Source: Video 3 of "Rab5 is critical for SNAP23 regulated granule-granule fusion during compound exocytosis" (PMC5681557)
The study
The authors use the RBL-2H3 mast cell line to ask how secretory granules fuse with the plasma membrane and with each other when cells carrying IgE are triggered with antigen, and what the small GTPase Rab5 and the SNARE protein SNAP23 do in this.

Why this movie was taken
It shows living cells transfected with constitutively active Rab5A tagged with mStrawberry (mStr-CA Rab5A, red), without added SNAP23. Untransfected cells lie in the same field for comparison. Cells were loaded with FITC-dextran (green) for 48 h and sensitized with IgE. FITC is quenched in acidic granules and brightens when a granule's interior is exposed to the outside medium and its pH rises; the signal is lost as the probe leaves or the granule re-acidifies. Antigen (DNP-HSA, 50 ng/ml) was added at t=0. Single field, Zeiss LSM 800 microscope, one image every 5 s; no clock or scale bar is visible in the two frames checked.

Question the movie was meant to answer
After antigen, when and where do green signals appear, how large and long-lasting are they, and do they differ between cells with and without red?

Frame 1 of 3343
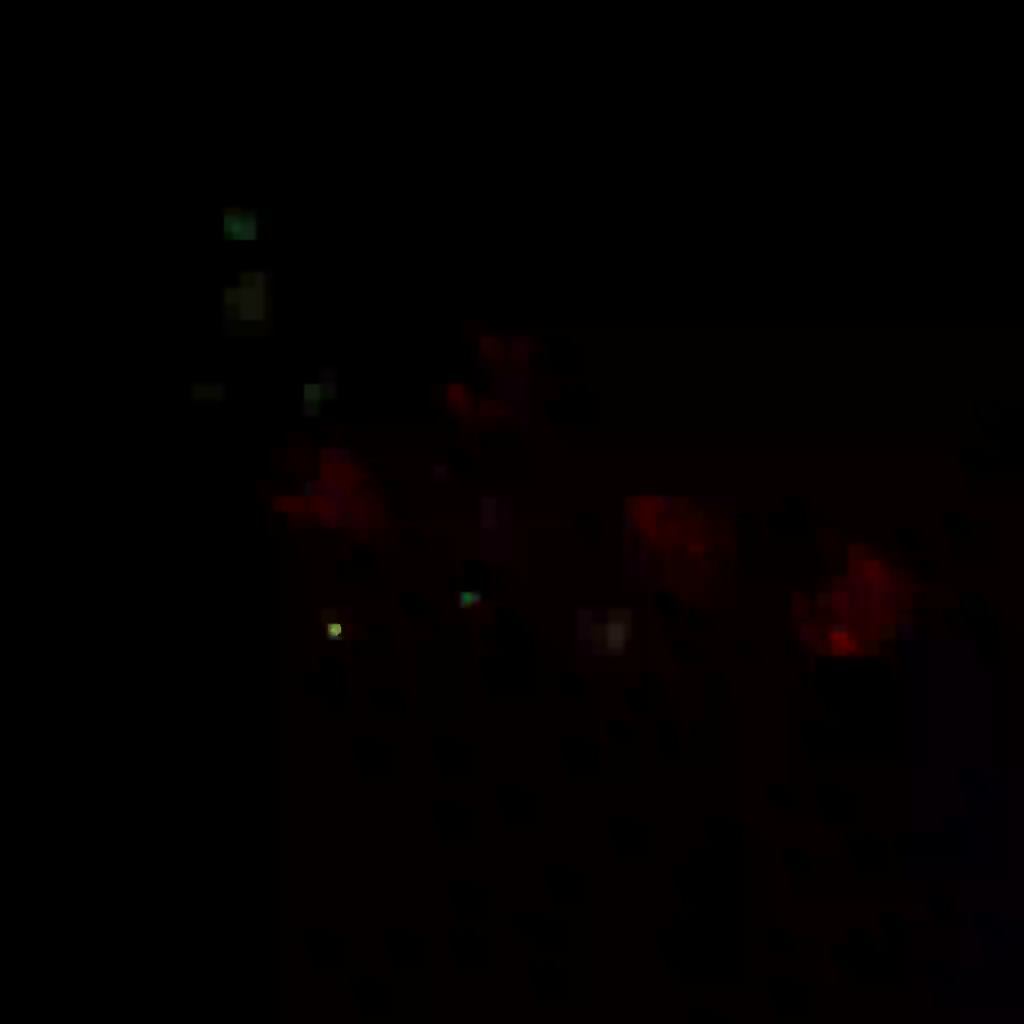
These RBL-2H3 mast cells store inflammatory mediators in acidic secretory granules and carry IgE on the FcεRI receptors at their surface. When antigen crosslinks that IgE, the signalling that follows, including a rise in calcium, drives SNARE proteins such as SNAP23 to fuse granules with the plasma membrane. Granules can open one by one, or fuse with one another first or in sequence, so that a larger compartment discharges. Rab5 normally directs tethering and fusion of early endosomes. The constitutively active form stays GTP-bound, and the experiment asks whether this changes how granules join and open. FITC-dextran, taken up into the granules, should brighten when a fusion pore lets their acid interior neutralise.

At the start the system is largely at rest. About four cells or cell clusters show mStr-CA Rab5A, in uneven patches that probably reflect Rab5-bearing membranes, though the blocky image cannot resolve individual compartments. Almost no FITC shines within them, as expected if the granules are closed and acidic. The few small FITC spots lie mostly outside the Rab5A-positive areas, perhaps in untransfected cells, whose outlines are invisible. One frame cannot tell whether these are spontaneous fusions, dextran in less acidic compartments or debris, so they serve as the baseline.

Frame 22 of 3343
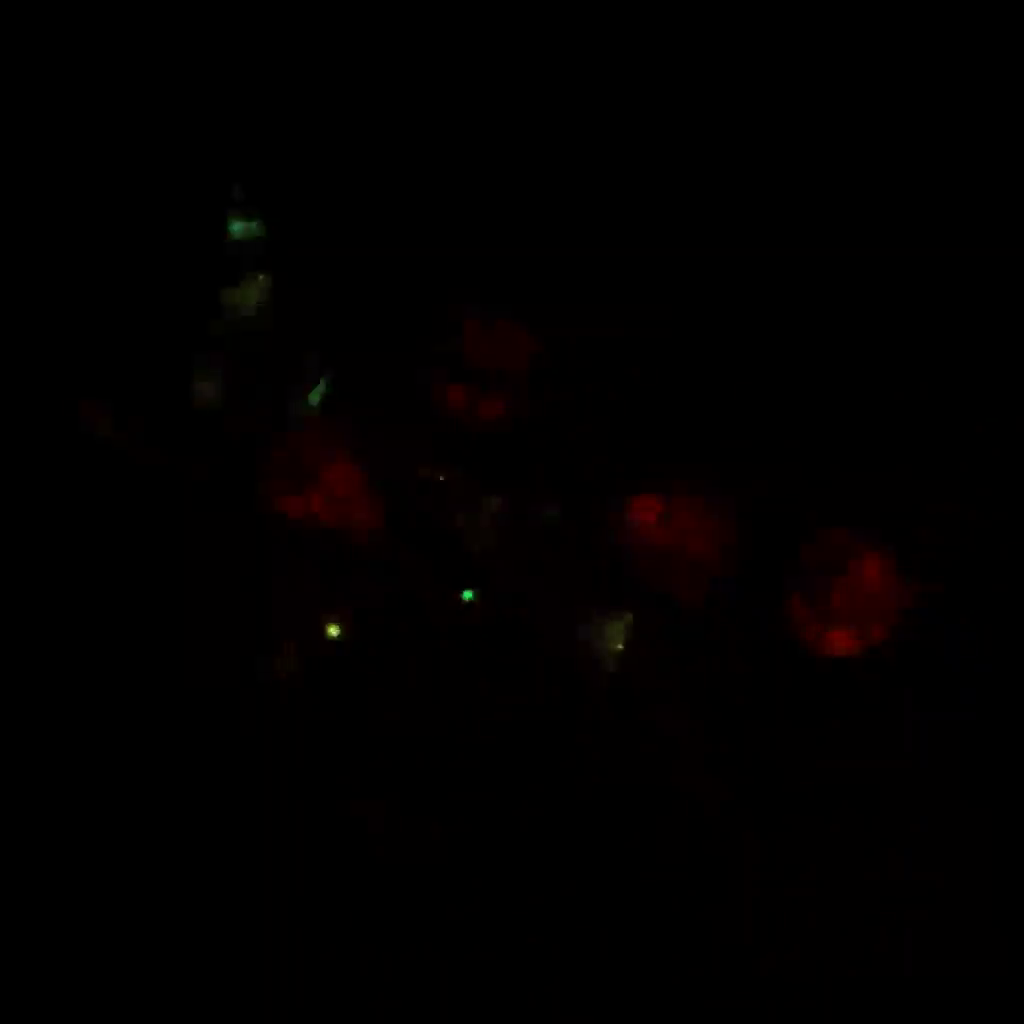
The cells show no sign of degranulating yet: every FITC signal of any size sits where it did at the start, and none has appeared within the Rab5A-positive cells. The apparent brightening of several spots comes with general sharpening of a blocky image, so it is not evidence that granules are opening. If fusion has begun, it is too little to detect here. Some of the steady spots give signal in both channels, which fits autofluorescent material or debris better than freshly neutralised granules.

The clearer view does refine the first note: mStr-CA Rab5A is concentrated in a few large, rounded patches over a dimmer cell body. In other cells, GTP-locked Rab5 drives early endosomes to fuse into enlarged compartments, so these patches are probably swollen or clustered endosomes, though granule membranes could contribute. The real time elapsed is uncertain, because each 5 s image may span many video frames.

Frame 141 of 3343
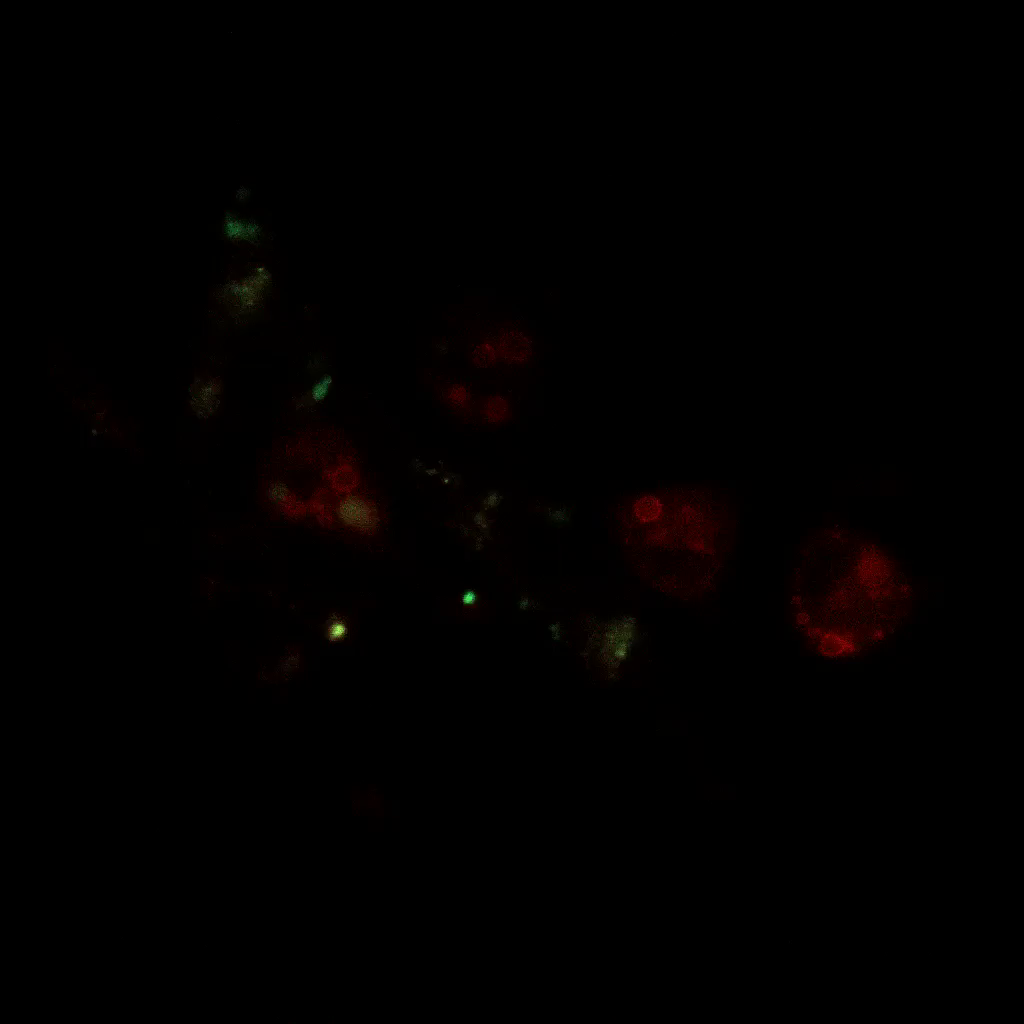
One cell expressing mStr-CA Rab5A has started to respond: a very large compartment at its edge, about a third of the cell's width, fills with FITC signal and stays bright. A smaller one lights up later on the opposite side. Their dextran has probably been neutralised through fusion pores, and the lasting signal suggests that the pore is narrow or the dextran leaves slowly. Neutralisation without fusion, or movement into focus, remains possible.

In other work, single RBL granules are below a micrometre or so, so this compartment probably formed by granules fusing with one another. Because the whole compartment brightens together, they had probably merged beforehand. The other three Rab5A cells remain dark.

As the image sharpens, CA Rab5A appears as rings around dark interiors, placing it on the membranes of giant vesicles. This weakens my earlier view that they are mainly endosomes: some may be enlarged granules. Outside these cells, a few small, faint FITC spots appear, possibly single-granule fusions in untransfected cells.

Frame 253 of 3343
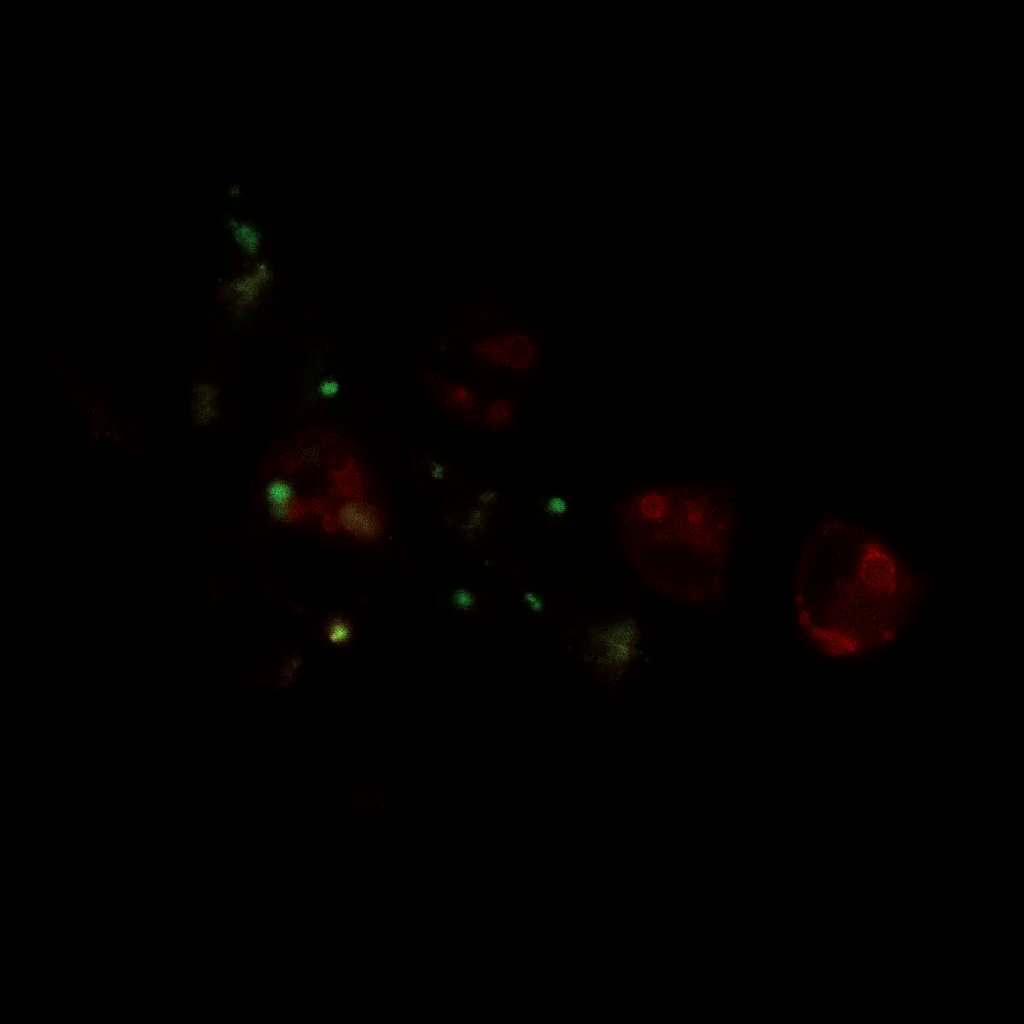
The responding Rab5A cell has now opened two more sites. The faint compartment at its edge jumps to strong FITC signal and stays lit through most of the interval, in keeping with rapid neutralisation through a fusion pore followed by slow dextran loss. It soon looks two-lobed, and by the end the lobe nearer the cell's base has faded while the other remains bright. This suggests two joined or neighbouring granules that lose dextran or re-acidify separately, so they probably had not fully merged.

Around frame 223 a round compartment deeper in the cell, about as wide as one lobe, flashes almost as brightly. It loses about two-thirds of its signal within six frames and is reduced to a faint patch about twelve frames later. A wide pore that empties the granule quickly would fit, as would prompt resealing and re-acidification. The same CA Rab5A cell therefore produces both a long and a brief event.

The earlier giant compartment dims by roughly a third but stays lit, as slow dextran loss would predict. Its FITC is weak throughout, so it may have been only partly neutralised.

Outside the Rab5A cells, one small spot brightens gradually and persists, so long-lasting FITC is not unique to them. The other three Rab5A cells still show no FITC, so the response is uneven even among expressing cells.

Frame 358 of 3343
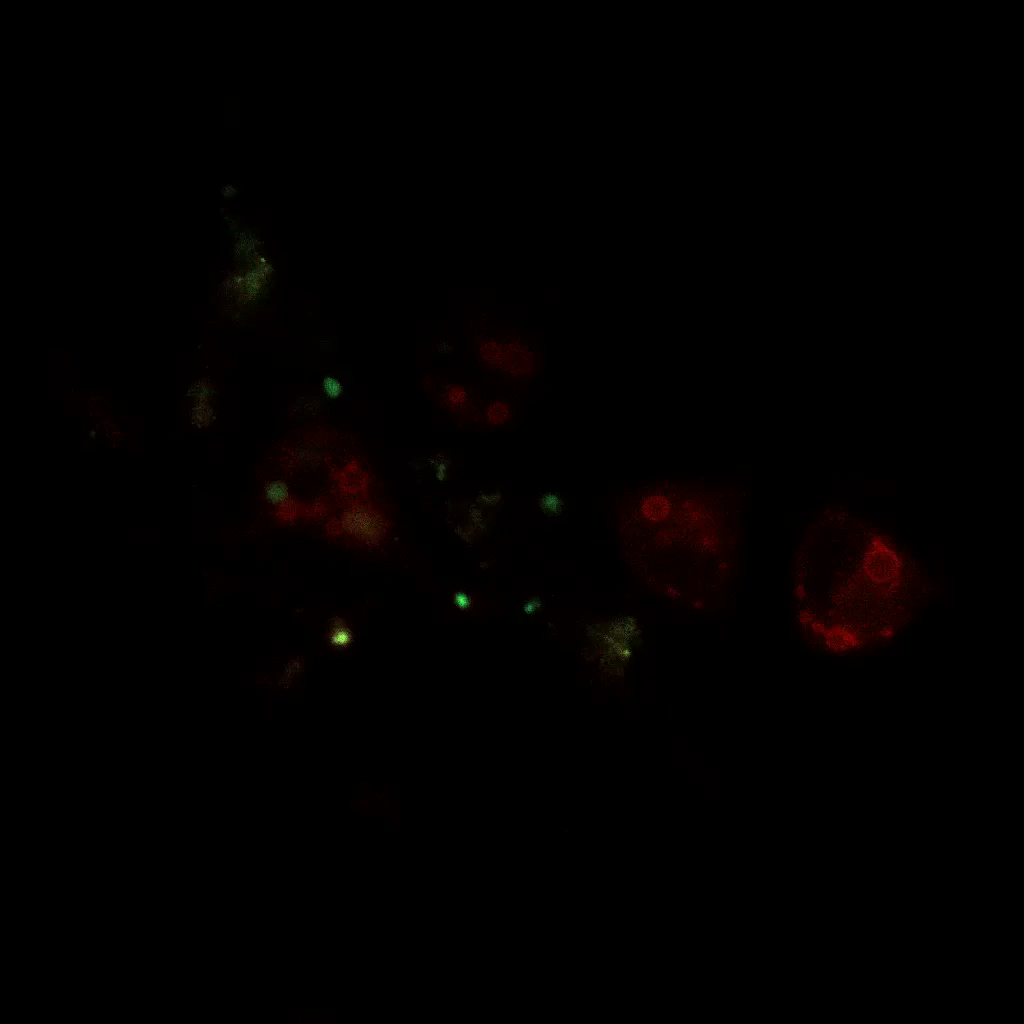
The responding Rab5A cell is now losing signal from its opened compartment instead of opening new ones. The remaining lobe dims steadily but stays round and close to its original size, while its former partner has already gone dark. A granule collapsing into the plasma membrane should flatten and empty quickly, so this one probably kept its shape, with dextran leaking through a restricted pore or its interior re-acidifying after resealing. FITC intensity alone cannot separate these. General bleaching or focus drift is unlikely to explain all of it, because one spot outside the Rab5A cells brightens as this lobe fades.

Other FITC sites outside these cells also behave independently: an elongated patch fades partway through, and one small spot dims late. Slow decay is therefore not special to Rab5A cells.

The other three Rab5A cells still show no clear FITC release. Their Rab5A-ringed vesicles persist with dark interiors, so they are either still acidic or contain little dextran; a ring alone does not identify a release-ready granule.

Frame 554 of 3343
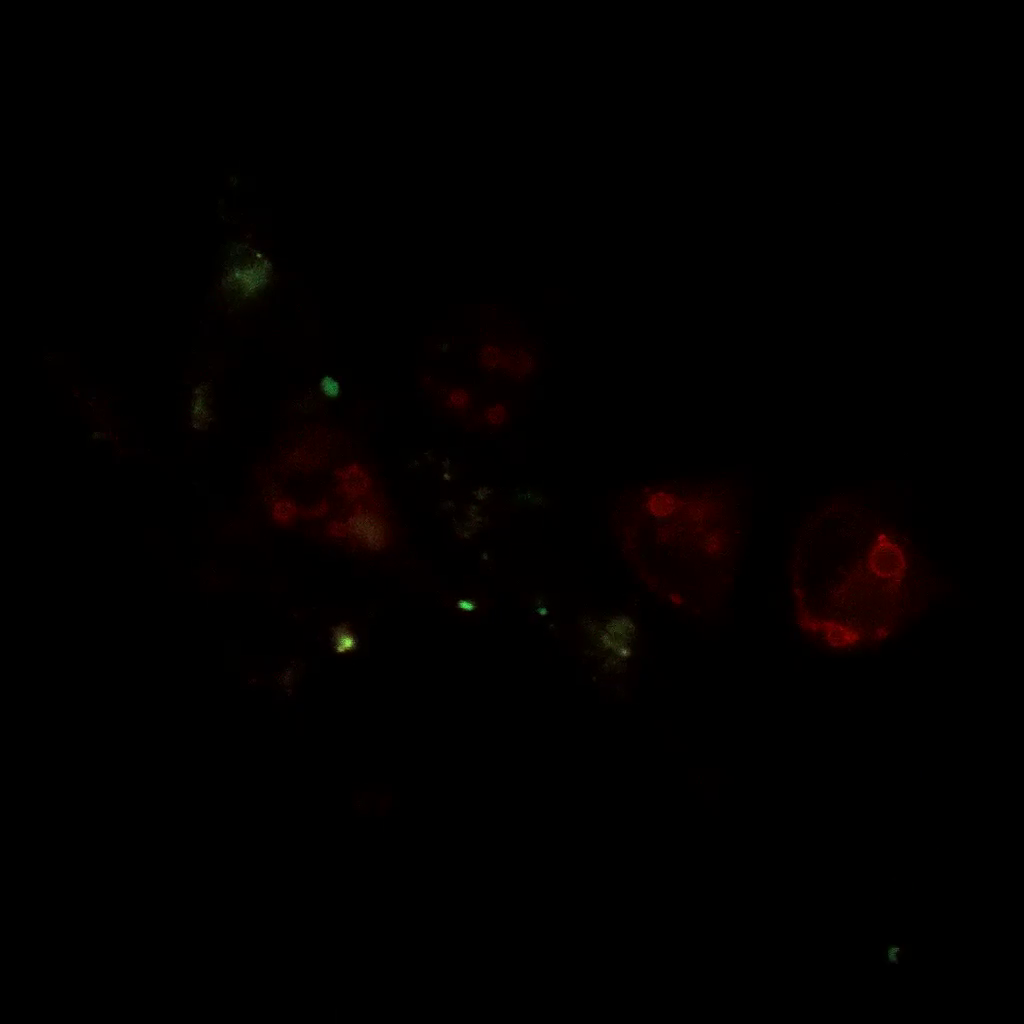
The responding Rab5A cell finishes the FITC release that began earlier and opens no clear new site. Its remaining lobe fades gradually to background while staying round. That strengthens the case for dextran leaking through a narrow pore, or for the granule resealing and re-acidifying, over rapid collapse into the plasma membrane. No Rab5A ring is evident where the lobe was, whereas the ringed vesicle beside it stays dark and persists. So the Rab5A-ringed vesicles may not be the ones that release, though a weak coat could be missed. Late in the interval, however, a faint, diffuse Rab5A-bearing vesicle begins to emerge where the deeper compartment had flashed. Rab5A may be gathering on membrane retrieved after release, or another vesicle may be moving into the plane.

Outside the Rab5A cells, one FITC site stays bright at first, then fades almost completely. Its main loss begins with a brief focal dip, but it does not recover fully with its neighbours, so it has probably lost signal or moved out of the plane. Two others remain bright throughout, although these could be trapped or extracellular dextran.

The other three Rab5A cells show no FITC release, and their giant ringed vesicles persist without clear growth or fusion. Expressing CA Rab5A and having giant vesicles is evidently not enough to make a cell respond by now.

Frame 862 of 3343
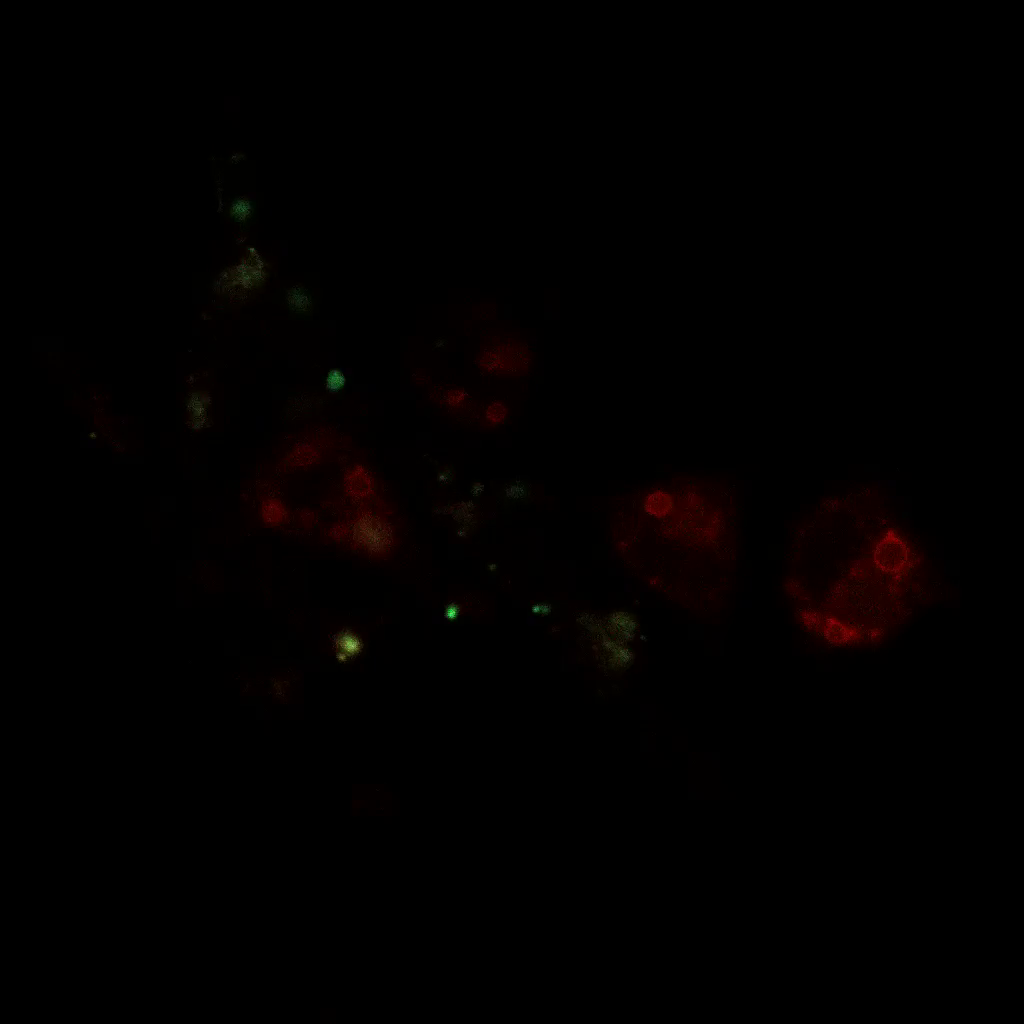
The system now shows new FITC signal outside the Rab5A cells, while all four cells expressing Rab5A stay without new release. Late in the interval, two rounded spots emerge near the mottled patch beyond the earlier responder. One is faintly visible before it strengthens; the other appears only at the end. They are probably granules in untransfected cells neutralising as fusion pores open, so the late response is not confined to CA Rab5A cells. However, focus seems to shift slightly at the end, when fainter spots also appear elsewhere, so compartments may simply have come into view.

The long-lived spot beside the earlier responder stays lit throughout, and a second bright one shifts and turns without fading. Such persistence suggests retained dextran in compartments that no longer acidify, or trapped extracellular material, more than brief full-collapse fusion.

In the Rab5A cells, giant ringed vesicles keep their dark interiors. In the responder, the Rab5A vesicle at the place of the earlier brief flash becomes a clearer ring, its rim contrast roughly doubling, with no FITC inside. Recruitment of Rab5A to a resealed, re-acidified or emptied compartment would fit, but identity with the flashed granule is not shown. The responder's dim giant compartment hardly changes, so it is now neither filling nor emptying much.

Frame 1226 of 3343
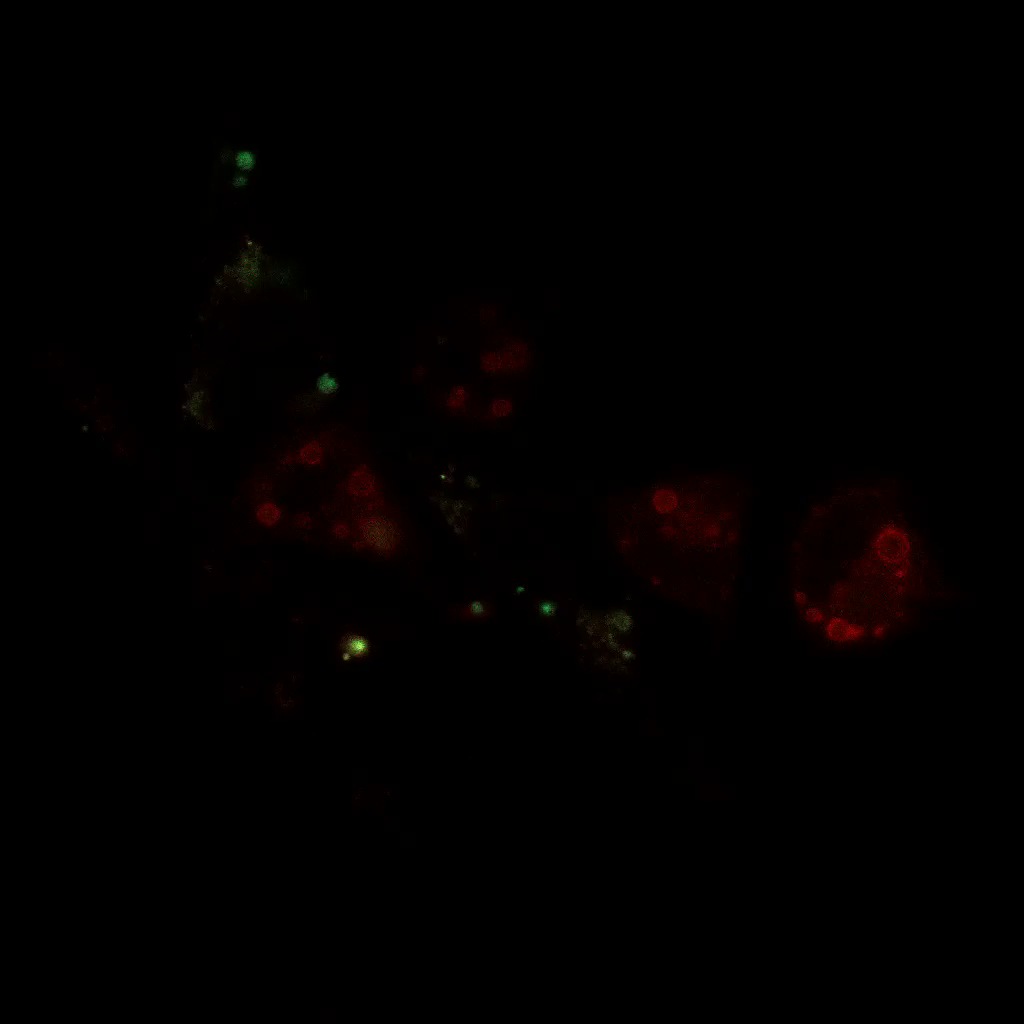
FITC-bearing compartments outside the four main Rab5A cells keep changing one by one, while those four cells show no new release. Early on, a round compartment between the granule cluster and the next Rab5A cell relights close to where one had faded before, and is lost again by about frame 1050. Focus softens elsewhere at the same time, so this body probably floats in and out of the plane while keeping neutral dextran, and its earlier fading need not have been emptying. A tiny compartment nearby brightens midway and stays lit, and its neighbour changes from a double spot to one stronger spot. Either could be granule neutralisation through a fusion pore, though tiny spots can also drift into focus. Another, formerly very bright, fades late in the interval, probably by losing dextran or re-acidifying. It lies against a weak Rab5A patch, so I should not assume that every such compartment belongs to an untransfected cell.

Of the two late spots noted before, the one beyond the mottled patch moves steadily outward while staying round, and a smaller one appears beside it. This fits retained dextran carried by a moving cell edge or process more than granule collapse. The other weakens and later returns faintly, so focus explains it better than fusion.

The Rab5A-ringed vesicles persist with FITC-dark interiors, and the ring at the responder's earlier flash site strengthens further.

